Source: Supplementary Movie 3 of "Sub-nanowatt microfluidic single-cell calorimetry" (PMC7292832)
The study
The authors build a chip calorimeter, a thin parylene microfluidic channel suspended in vacuum over a silicon wafer, to measure the heat given off by single cells of the ciliate Tetrahymena thermophila (strain SB210). Cells are first fed 40 nm iron oxide nanoparticles for about 1 h, so that magnets under the device can hold one in the middle of the channel, over the temperature-sensing thermopile junctions.

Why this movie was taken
It documents the cell-removal step of the procedure, in which a pulse of faster flow is applied so that a baseline without the cell can be recorded. It is an LED-lit microscope view with no fluorescent marker; colours report nothing specific. Single panel. Printed labels read "Cell removal" with a down arrow, and "Pulsed flow" with an arrow to the right. The channel interior is 35 × 50 µm in cross-section; a platinum heater and bismuth–platinum thermopile lie beneath it, not labelled individually here. Frame interval, playback speed and scale bar are not given.

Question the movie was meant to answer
What happens to a magnetically held cell in the channel when a pulse of flow is applied?

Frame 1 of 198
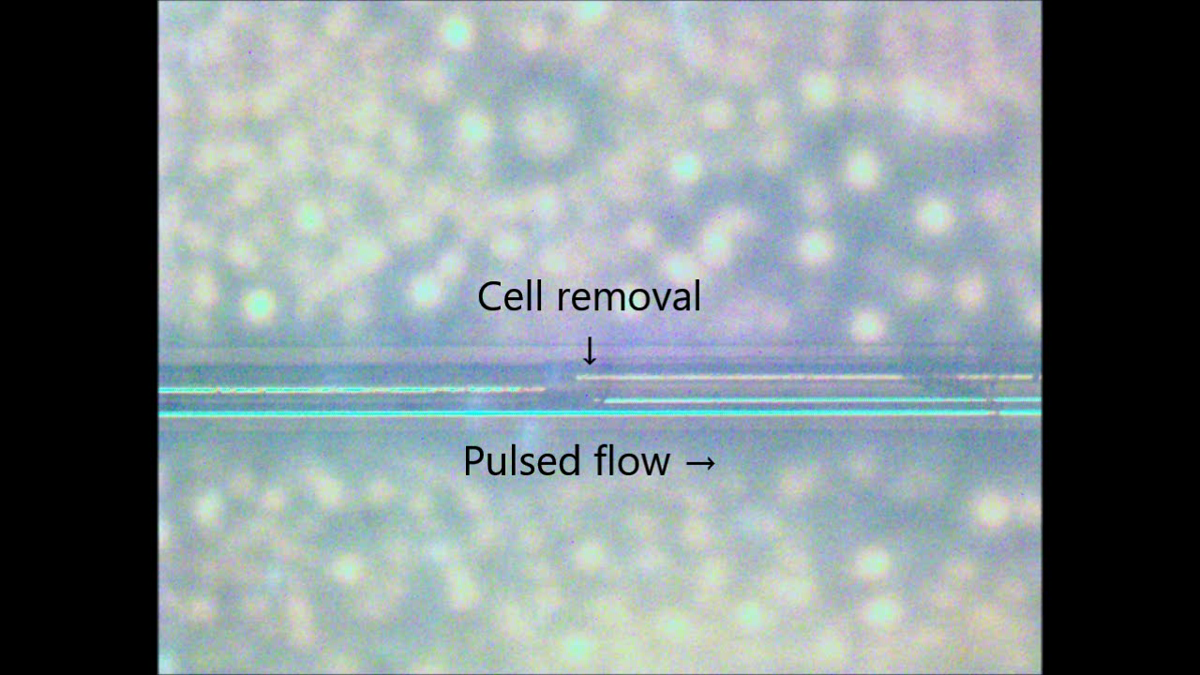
The system is a single *Tetrahymena thermophila*, a transparent ciliate about 50 µm long that swims freely at roughly 500 µm per second (PMC8531007), confined in a channel not much wider than itself. Ciliates swim by beating rows of cilia, powered by dynein motors that hydrolyse ATP, and they sweep particles into the oral apparatus and pack them into food vacuoles. Iron oxide fed this way probably sits mostly in those vacuoles, so the magnets pull on the cell from inside while its metabolism keeps releasing heat onto the thermopile. The coming pulse sets viscous drag against that hold, plus any ciliary thrust or adhesion to the wall. A cell that takes up much of the bore should feel strong drag, because fluid must squeeze around it.

The cell is most likely held just below the "Cell removal" arrow, where something hides the first stretch of a metal trace running beside one side wall, over a length about equal to the channel's width. In the same study's injection recording of this view, a moving cell hides these traces in the same way and is caught at this spot. The wider gap and offset between the traces just upstream belong to the device. Neither cilia nor vacuoles are resolved, and one still frame cannot show beating or flow. The many round spots lie outside the channel, over the wafer, so they are not a population of cells.

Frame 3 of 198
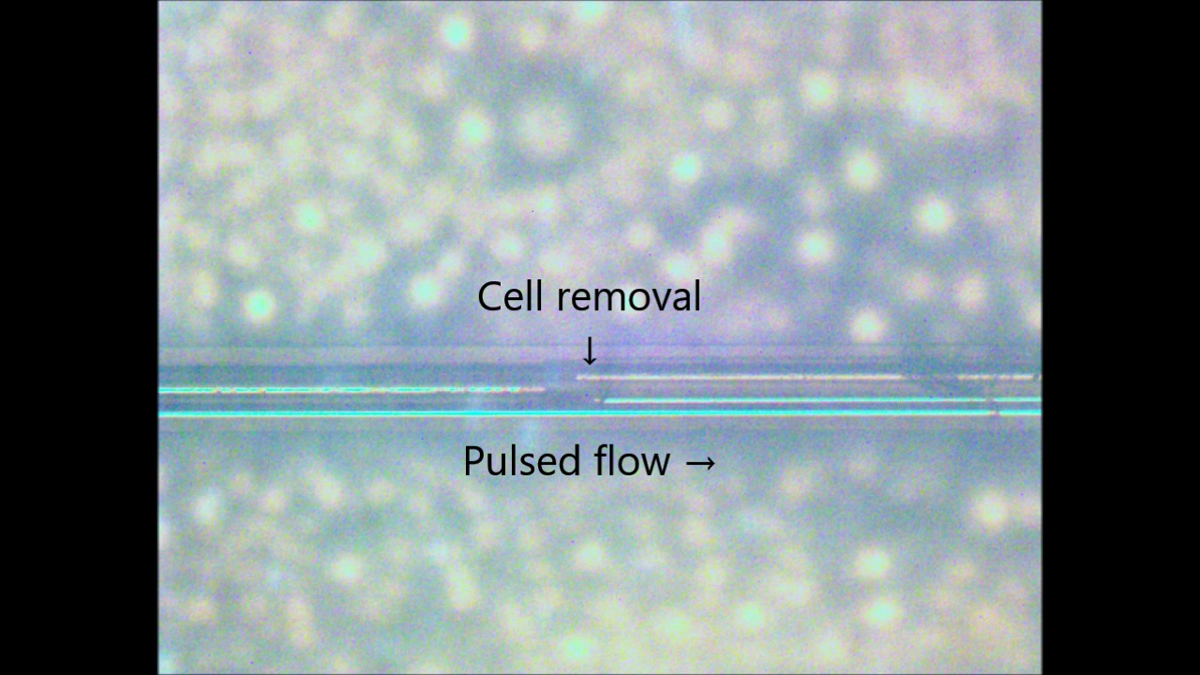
The *Tetrahymena* remains held: the start of the metal trace under the arrow is still hidden over the same stretch, and nothing in the channel has moved downstream. The magnetic pull on its ingested iron oxide, perhaps helped by wall contact, still balances drag and any ciliary push. The pulse may simply not have started, since no tracer reveals the flow.

On its own the stillness does not separate a cell from a fixed structure; the identification rests on its match to the cell caught here in the study's injection recording. It also says nothing about whether the cilia are active, because a held cell could keep beating them without travelling, and they are not resolved here.

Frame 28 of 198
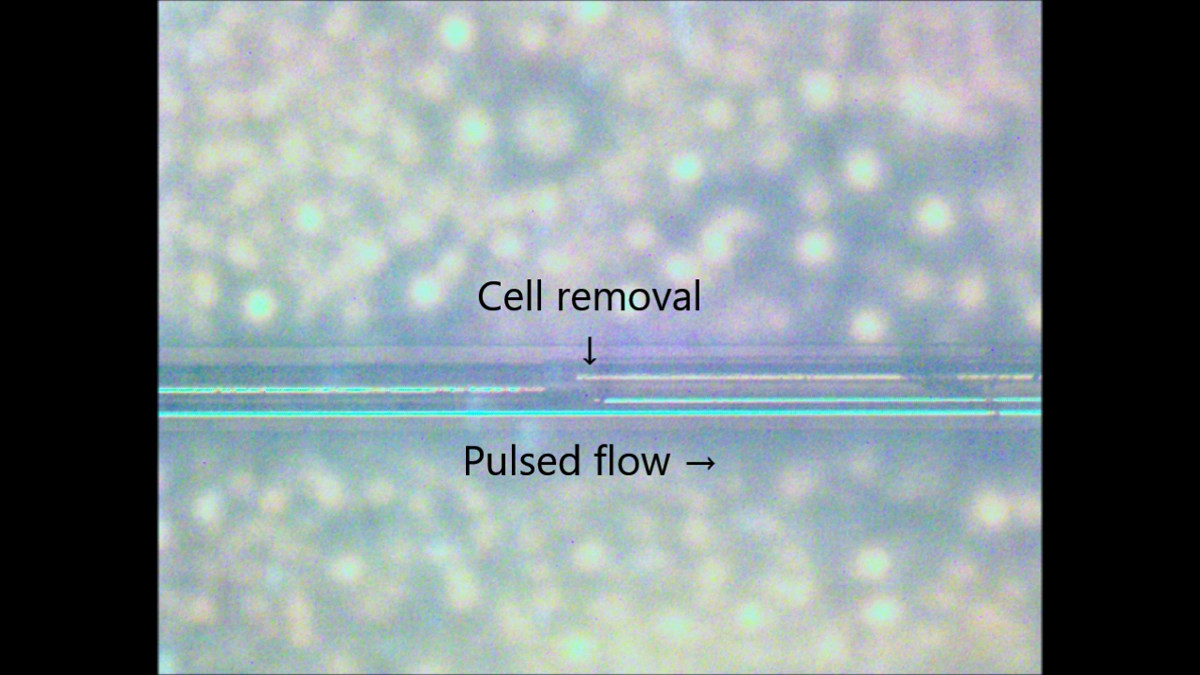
The *Tetrahymena* is still not released: it hides the same stretch of trace below the arrow, with its downstream end displaced by less than about 1 µm, and nothing travels along the channel. Any drag on it is still below the combined hold of the magnets on its ingested iron oxide and any wall contact. The printed flow label is present throughout, so it does not show that the pulse has begun.

A second, oblique interruption of the traces farther downstream is just as stationary. It belongs to the device rather than to another trapped cell, because the study's injection recording shows the same mark in the same place. The held cell shows no slide along the channel, but rotation about its own axis or ciliary beating would not be detected at this contrast.

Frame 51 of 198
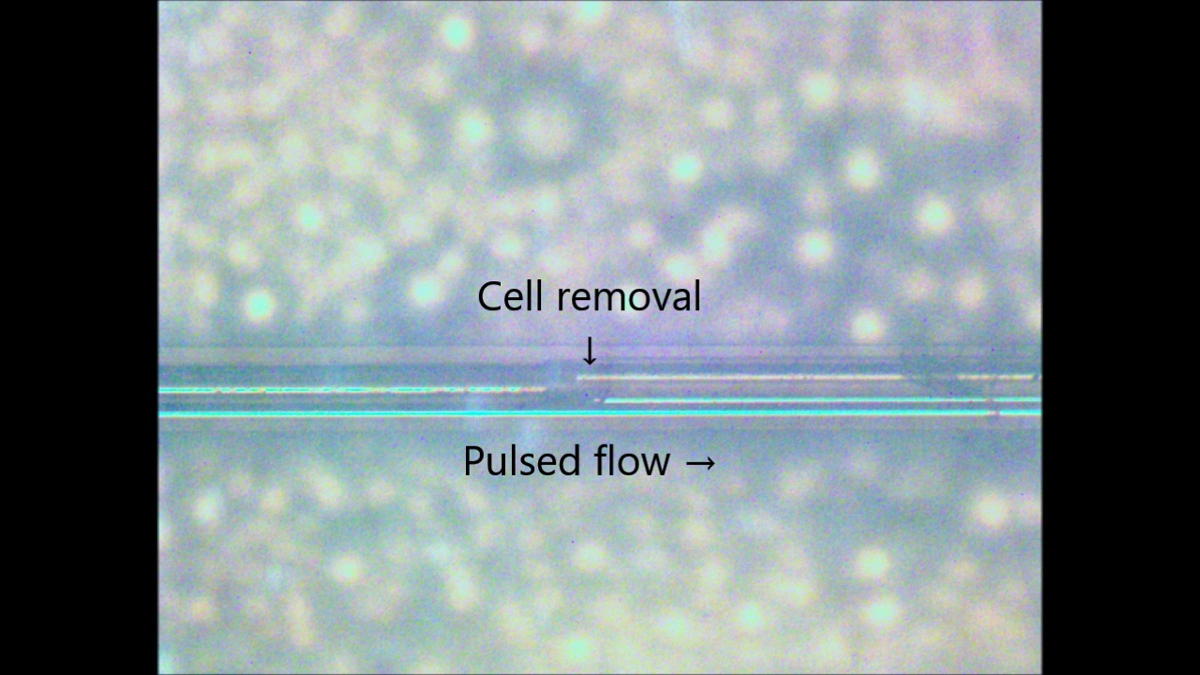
The *Tetrahymena* has not been released. It hides the same first stretch of trace under the arrow, and nothing passes downstream along the channel, so the magnetic hold on its ingested iron oxide still matches or exceeds the drag. The pulse may equally not have begun, so this quiet stretch cannot tell us how strong the hold is.

The hidden stretch is not evenly dark. A short piece of the trace shows near its downstream end, followed by a dark gap, and this pattern has also kept its place. The cell is therefore probably more transparent in one part than in another, or lies partly beside the trace, but no organelle can be named from that. The unchanged pattern gives no sign of the cell turning or deforming, although the recording updates too seldom to exclude brief movements that reversed.

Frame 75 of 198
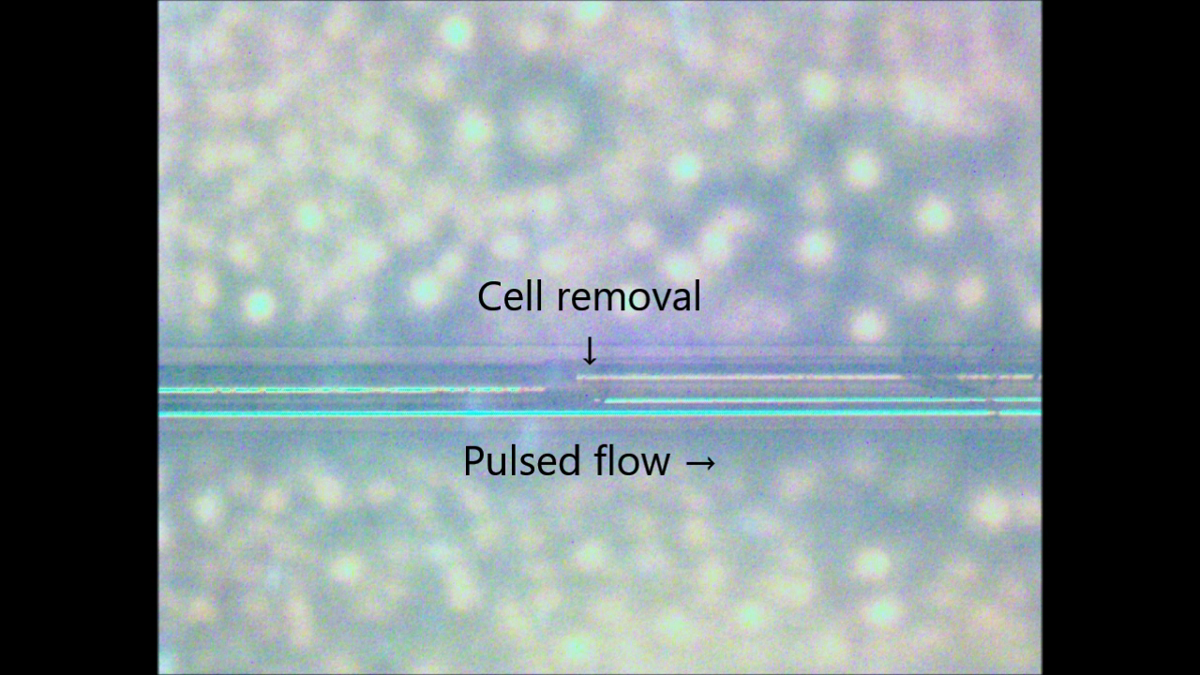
The *Tetrahymena* is still in place over this interval, and no cell-sized body is seen travelling downstream. The trace under the arrow is hidden over the same length and just as deeply as before, and the short visible piece near the cell's downstream end has not moved. A cell that had left would have uncovered the start of the trace, so release without notice is unlikely.

Drag therefore still does not exceed the magnetic pull on the ingested iron oxide together with any wall contact, or the pulse has yet to come. The constant depth of the shadow also argues against the cell thinning, bursting or shedding material. Ciliary beating and the cell's physiological condition remain unknown.

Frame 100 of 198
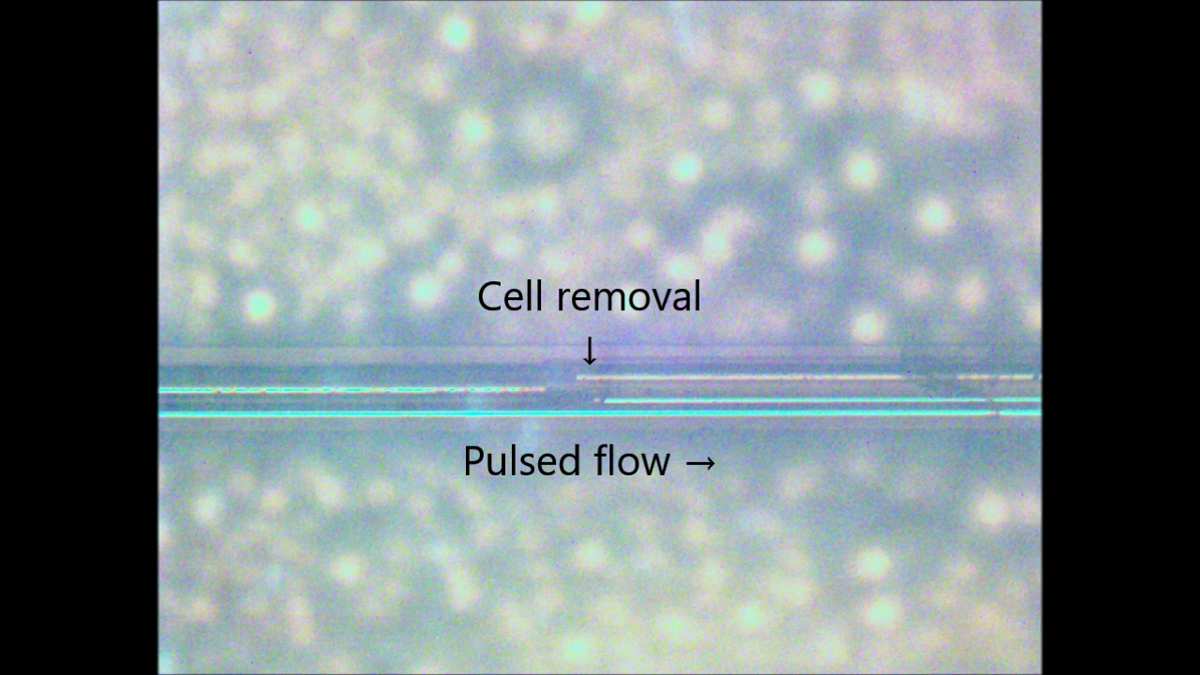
The *Tetrahymena* remains trapped over this interval: it still hides the start of the trace under the arrow, with its downstream end in the same place, and no cell-sized body travels along the channel. Neither the length of the hidden stretch nor its darkness has changed measurably, so nothing indicates the cell rocking in the magnetic trap or pulling against its ingested iron oxide. In the study's injection recording, by contrast, the newly caught cell visibly shifts within the trap, so holding does not by itself make a cell motionless.

This cell may be pressed more firmly against the wall, or it may move less; the sparse updates of the recording could also miss quick jostling. Drag has not yet overcome the magnetic hold. The pulse's timing and the cell's condition remain unknown.

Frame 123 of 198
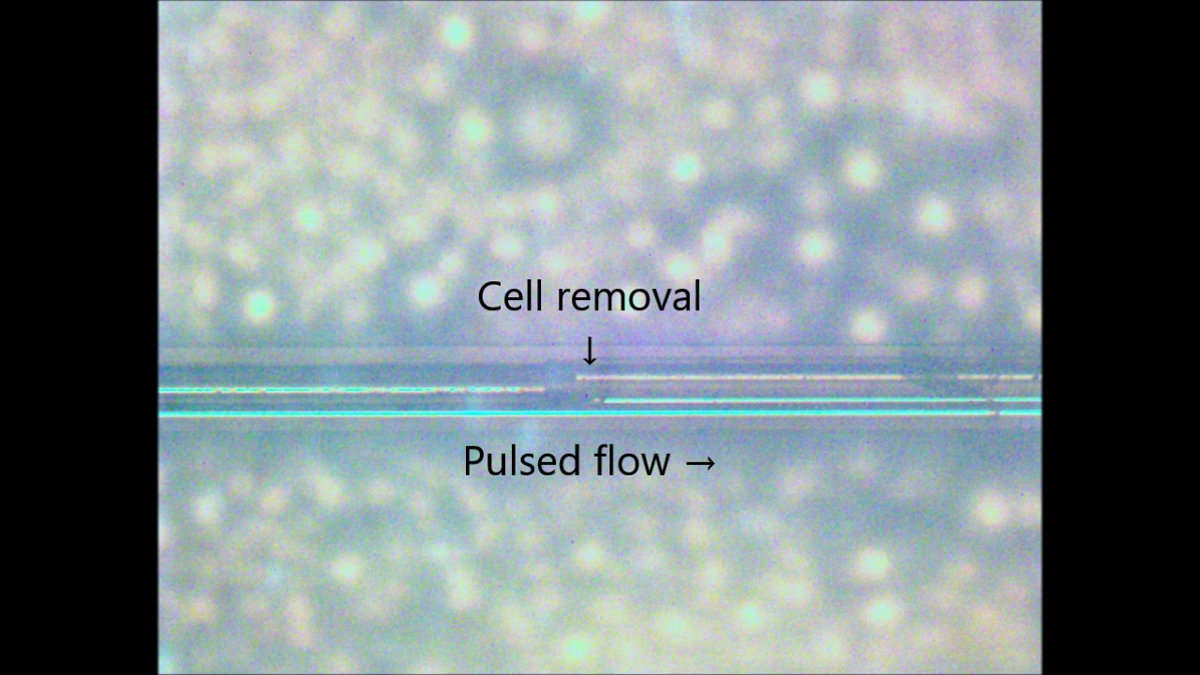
The *Tetrahymena* is again not released: the trace under the arrow stays hidden over the same stretch, and no cell-sized body slides out or travels downstream. The small differences in shade beneath the arrow are no larger than those elsewhere in the image, so they do not show the cell leaving, turning or deforming.

The magnetic pull on its ingested iron oxide, with any wall contact, continues to resist whatever drag is present. The pulse may be too brief to have been caught, or still to come, since nothing carried by the fluid reveals its speed, but it has not dislodged the cell. The oblique mark downstream has also stayed fixed, as a device structure should. Ciliary activity remains unresolved.

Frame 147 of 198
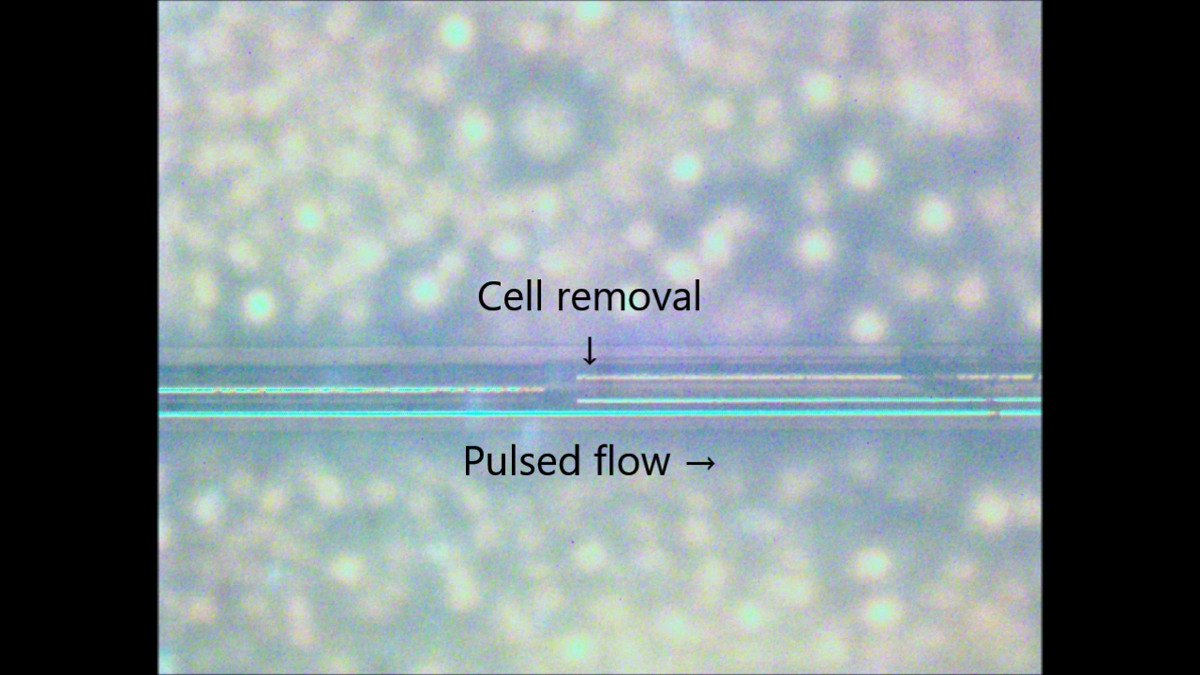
The *Tetrahymena* has now almost certainly been swept off the sensing region. The start of the metal trace under the arrow, hidden until now, is fully uncovered and runs unbroken to the same starting point as its neighbour, while the fixed breaks in the device have not moved. The hidden stretch was about as long as the channel is wide, roughly 35–50 µm depending on which channel side faces the viewer, which suits a single ciliate. A faint dimming that reached from this trace past the middle of the bore has lifted too, so the cell's body extended well across the channel.

Drag from the pulse probably rose above the magnetic pull on the ingested iron oxide and any wall contact. The hold gave way between two successive images, the last with the cell being shown until frame 146, so the release is abrupt at this sampling but its speed and the cell's path are not recorded. The downstream direction is inferred from the flow label. A small dark speck beside the trace is still present and was therefore no part of the cell. Its condition after release is unknown.

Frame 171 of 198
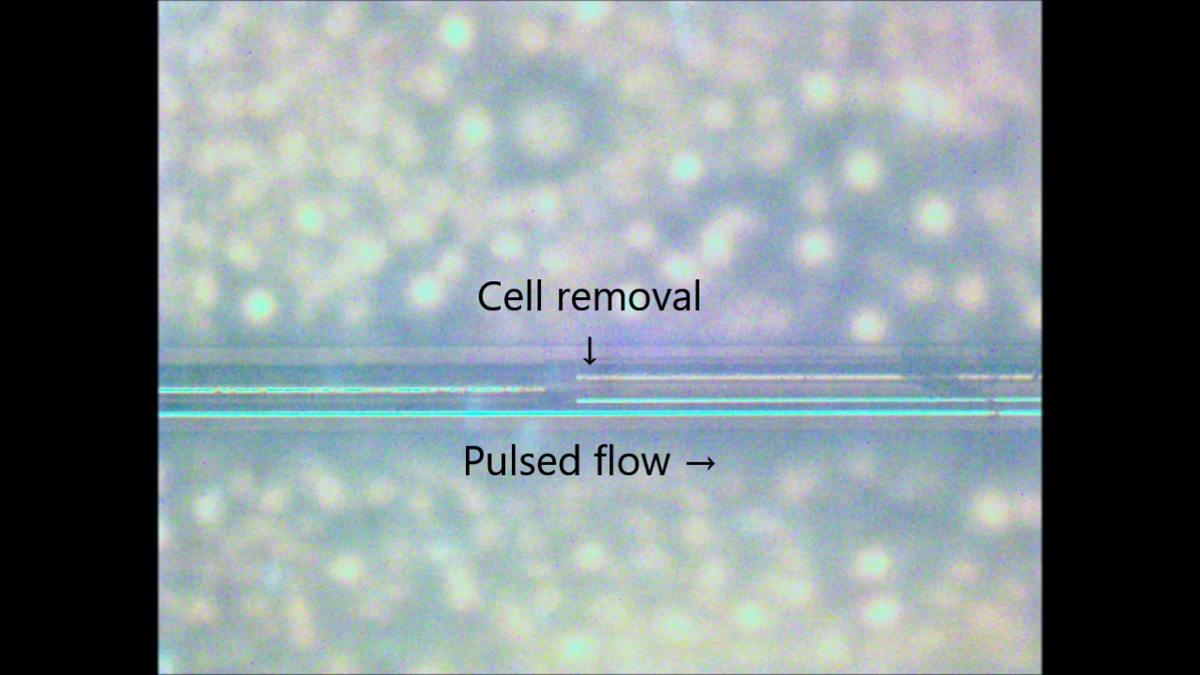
The *Tetrahymena* has stayed away: the start of the trace under the arrow remains uncovered, and no cell-sized body enters from either side. This persistence strengthens the reading of a true removal. A cell merely rocking or turning in the trap should probably have hidden the trace again by now.

Free *Tetrahymena* swim at about 500 µm per second (PMC8531007), and this one probably still carried iron, so it could in principle have swum back or been recaptured once the flow eased. Its absence suggests that it was carried beyond the reach of the magnets, or that flow is still keeping it away. With the cell gone, its metabolic heat, tabulated in a review at about 3 nW for *Tetrahymena* (PMC13074914), no longer reaches the thermopile. That is the state needed for a baseline, although no temperature signal is shown here.

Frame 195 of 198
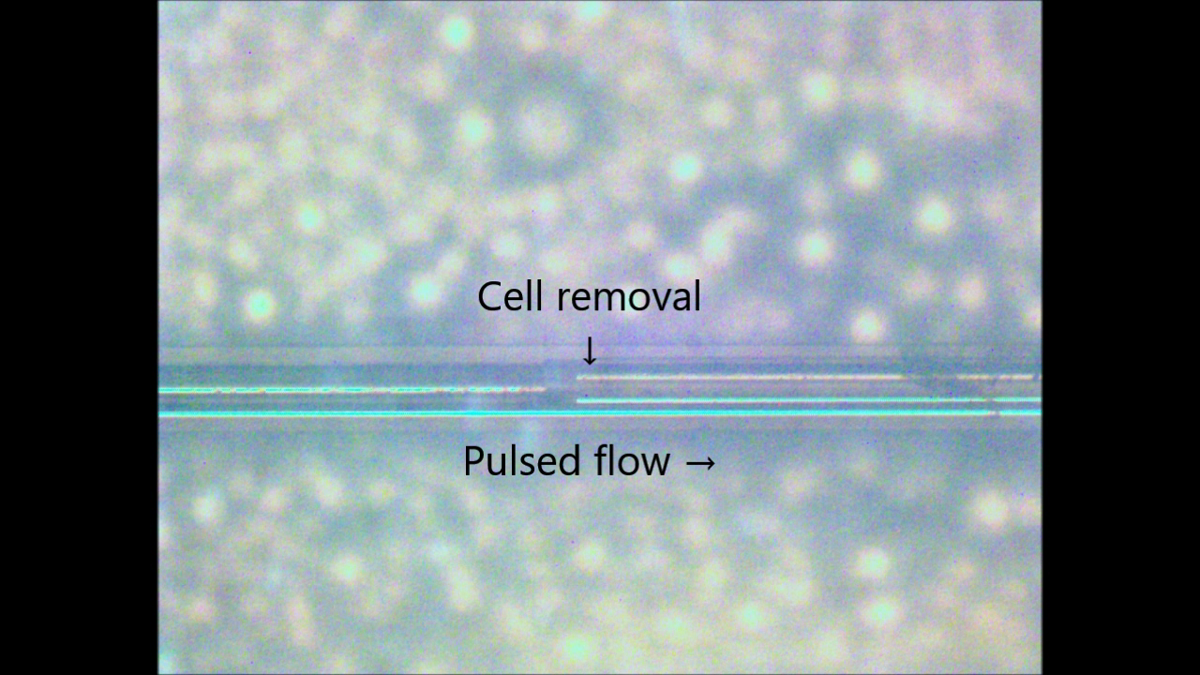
The sensing region still has no *Tetrahymena* near the movie's end: the start of the trace under the arrow stays uncovered, and no cell-sized body enters the channel in view. The oblique downstream mark is unchanged too, so the released cell has not visibly lodged against it.

No residue is discernible where the cell sat, which fits an intact cell leaving whole. Loose nanoparticles or small fragments could escape notice at this contrast, and wall contact could have added to the hold without leaving a visible trace, so a clean, undamaged release remains a guess.

For the movie's question, the evidence favours abrupt removal once drag overcame the magnetic hold, although neither the flow speed nor the cell's exit was seen. The vacant channel suits a baseline measurement, but whether the cell survived, or could be trapped again, is not shown.

